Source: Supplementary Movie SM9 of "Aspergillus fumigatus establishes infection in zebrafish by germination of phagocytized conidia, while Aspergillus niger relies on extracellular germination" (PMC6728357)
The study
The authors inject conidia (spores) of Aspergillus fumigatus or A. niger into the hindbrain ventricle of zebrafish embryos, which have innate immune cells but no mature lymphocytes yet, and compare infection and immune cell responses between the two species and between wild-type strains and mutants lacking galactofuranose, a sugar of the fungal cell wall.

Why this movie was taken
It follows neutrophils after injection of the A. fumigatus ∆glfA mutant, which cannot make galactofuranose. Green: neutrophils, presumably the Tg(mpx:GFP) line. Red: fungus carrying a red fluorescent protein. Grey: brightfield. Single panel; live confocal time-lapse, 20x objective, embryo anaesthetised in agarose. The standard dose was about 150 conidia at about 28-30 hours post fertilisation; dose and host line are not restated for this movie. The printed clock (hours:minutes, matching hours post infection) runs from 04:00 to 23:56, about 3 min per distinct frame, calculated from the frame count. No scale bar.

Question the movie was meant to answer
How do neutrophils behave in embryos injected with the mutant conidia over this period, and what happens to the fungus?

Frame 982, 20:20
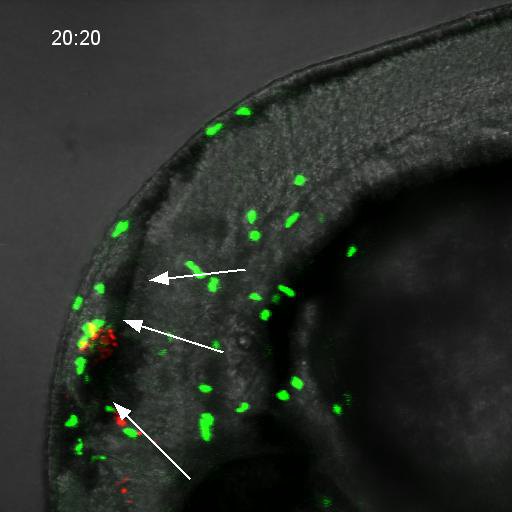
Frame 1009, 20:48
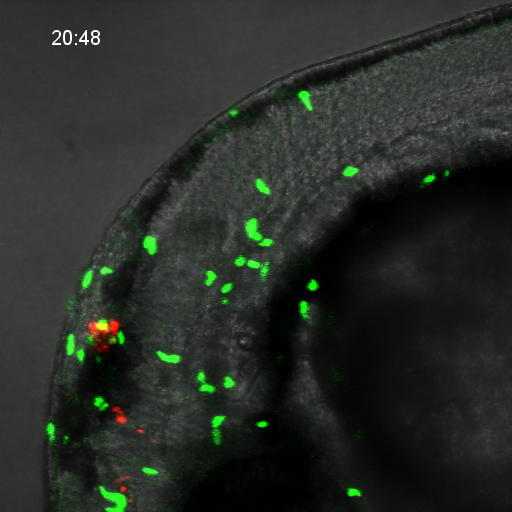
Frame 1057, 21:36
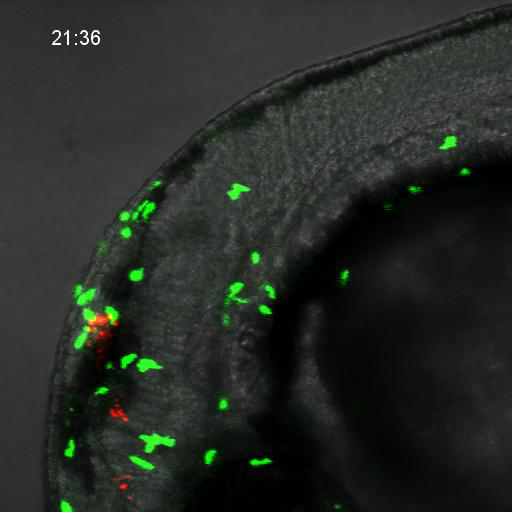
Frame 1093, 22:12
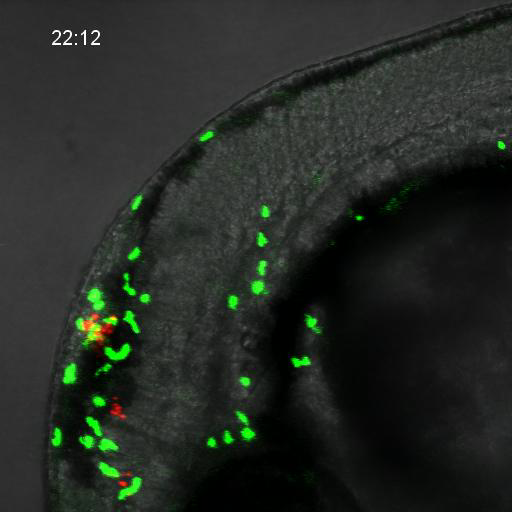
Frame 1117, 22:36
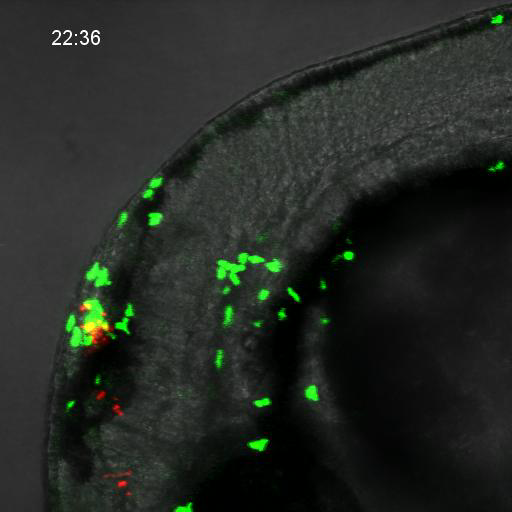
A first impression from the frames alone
A neutrophil probably carries one spore to another and lets it go. Seen: two grains lie apart at 20:54. A neutrophil covers the farther grain, then reaches the nearer one with fungal signal inside its outline. When it leaves at 21:06, both grains lie side by side and the farther site is empty. Known: shuttling of conidia from neutrophils to macrophages has been described in zebrafish and depends on beta-glucan. Inference: this may be such a handover in a mutant lacking galactofuranose, or a simple drop. The recipient is not visible here.

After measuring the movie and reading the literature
A neutrophil may have moved a fungal grain
In one event, a small fungal grain that had barely moved for over two hours ended up beside another grain just as a neutrophil passed over both, but nearby grains made two similar moves with no neutrophil touching them, so an unseen macrophage may have done it and no handover can be shown.

The claim that a neutrophil carried the grain could not be tested directly: macrophages are unlabelled and the view is flat. The general test that could be run went against it. Isolated grains were lost under a neutrophil no more often than chance: 4 of 22 (4.7 expected) here and 3 of 30 (5.1 expected) in wild-type SM4. What follows is one event.

In this embryo, injected with A. fumigatus conidia lacking galactofuranose, a line of grains trails from a small displaced clump. At 20:54 two remain. The outer one had shifted only a few pixels in over two hours. A neutrophil lies on it at 20:56 and 20:58. At 21:00 its site is empty, the neutrophil lies on the inner grain, and there is extra red on that grain's outer side, inside the cell. When the neutrophil has left at 21:06, two grains touch.

The relocation is real. Red in the two-grain area was 4,724-6,180 units before and about 4,900 after, tissue moved 0.6 px or less while the grain moved about 17 px, and red inside the neutrophil was far above 182 neutrophils away from the fungus.

Who moved it is uncertain. Timing favours the neutrophil, but only 1 of its 3 visits to that grain was followed by this move, and neutrophil cover fell in 8 of 73 earlier windows, so coincidence is possible. Of three inward steps by this line, two occurred without neutrophil contact: the middle grain at frames 917-921, with no neutrophil within 19 px of its path, and the pair at 1033-1039, with none within 12 px. In SM8 macrophages carry and gather mutant conidia, and the authors give that explanation for SM9. I put neutrophil dragging or carrying at about 45% and macrophage retraction at about 42%.

Handover is untested: no labelled recipient, no visible tether, and a time much later than published shuttles. Nothing here tests beta-glucan or galactofuranose.

The nearest paper opened, PMC6746390, describes shuttling and simple drop-off of A. fumigatus conidia by live neutrophils in zebrafish. Only the late time and this mutant would be new. The source paper reports conidial movement and clustering, and its viewed figures and Supplementary Fig. 1 show no such event. This is one ambiguous example of a known behaviour.

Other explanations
1. An unlabelled macrophage pulled the line of grains in while the neutrophil passed over. About 42%. For: 2 of 3 inward steps without neutrophil contact; grains lie on one line and collapse towards one clump; no enrichment of grain loss under neutrophils; SM8 shows macrophages carrying and merging mutant conidia; the authors attribute conidial movement in SM9 to unlabelled macrophages. Against: close timing here and red inside the neutrophil from one site to the other. No macrophage is visible, so this is untested too.

2. True neutrophil-to-macrophage shuttling. About 10%. For: published for A. fumigatus in zebrafish; the pair later moves without a neutrophil. Against: no recipient label, no visible tether; published shuttles occurred only in the first hours, not at about 21 h.

3. Focus change, colour bleed or tissue drift. About 3%. Against: red conserved, neutrophil controls low, shift 0.6 px or less. The grain's brightness did rise while covered (32-46 to 89-113), which could include a depth change.

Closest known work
Nearest: PMC6746390 (opened in part). Neutrophil-to-macrophage shuttling of A. fumigatus and T. marneffei conidia in zebrafish, involving beta-glucan; also complete drop-off and departure by live neutrophils, then reuptake (S5 Fig, S7 Movie, in another A. fumigatus cell-wall mutant). Same: host, fungus, release and departure. Different: cells of both types labelled, shuttles only in the first hours, no galactofuranose mutant in the passages read. Left as new, if the neutrophil did move the grain: only the late time (about 21 h) and the mutant.
PMC6728357 (source, opened in part): conidia move and cluster, attributed to macrophages.
PMC6010348 (abstract only): macrophages protect T. marneffei conidia from neutrophils.
Searches in checks found nothing closer.

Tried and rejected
- Tissue drift: 0.6 px or less.
- Green bleed into red: rejected against 182 other neutrophils.
- Grain destroyed: rejected, red conserved.
- General link between neutrophil cover and grain loss: not found in SM9 (4 of 22, expected 4.7) or SM4 (3 of 30, expected 5.1). An earlier, stricter version also found none (1 of 13, expected 4.7; 2 of 17, expected 6.7), but it missed the target event. Dense swarms can hide grains from both.
- Earlier visits to the outer site at 881-883 used its later position; following the grain gives visits at 931, 963 and 1017. Around 961-997 the grain shifted a few px, partly under the drawn arrow, so the 963 visit is hard to judge.
- Second example at frames 839-859, when the line spread out under a neutrophil: not counted, since two grains were out independently of it.
- SM4 candidate near frame 579: inside a neutrophil swarm, no separate grain visible.

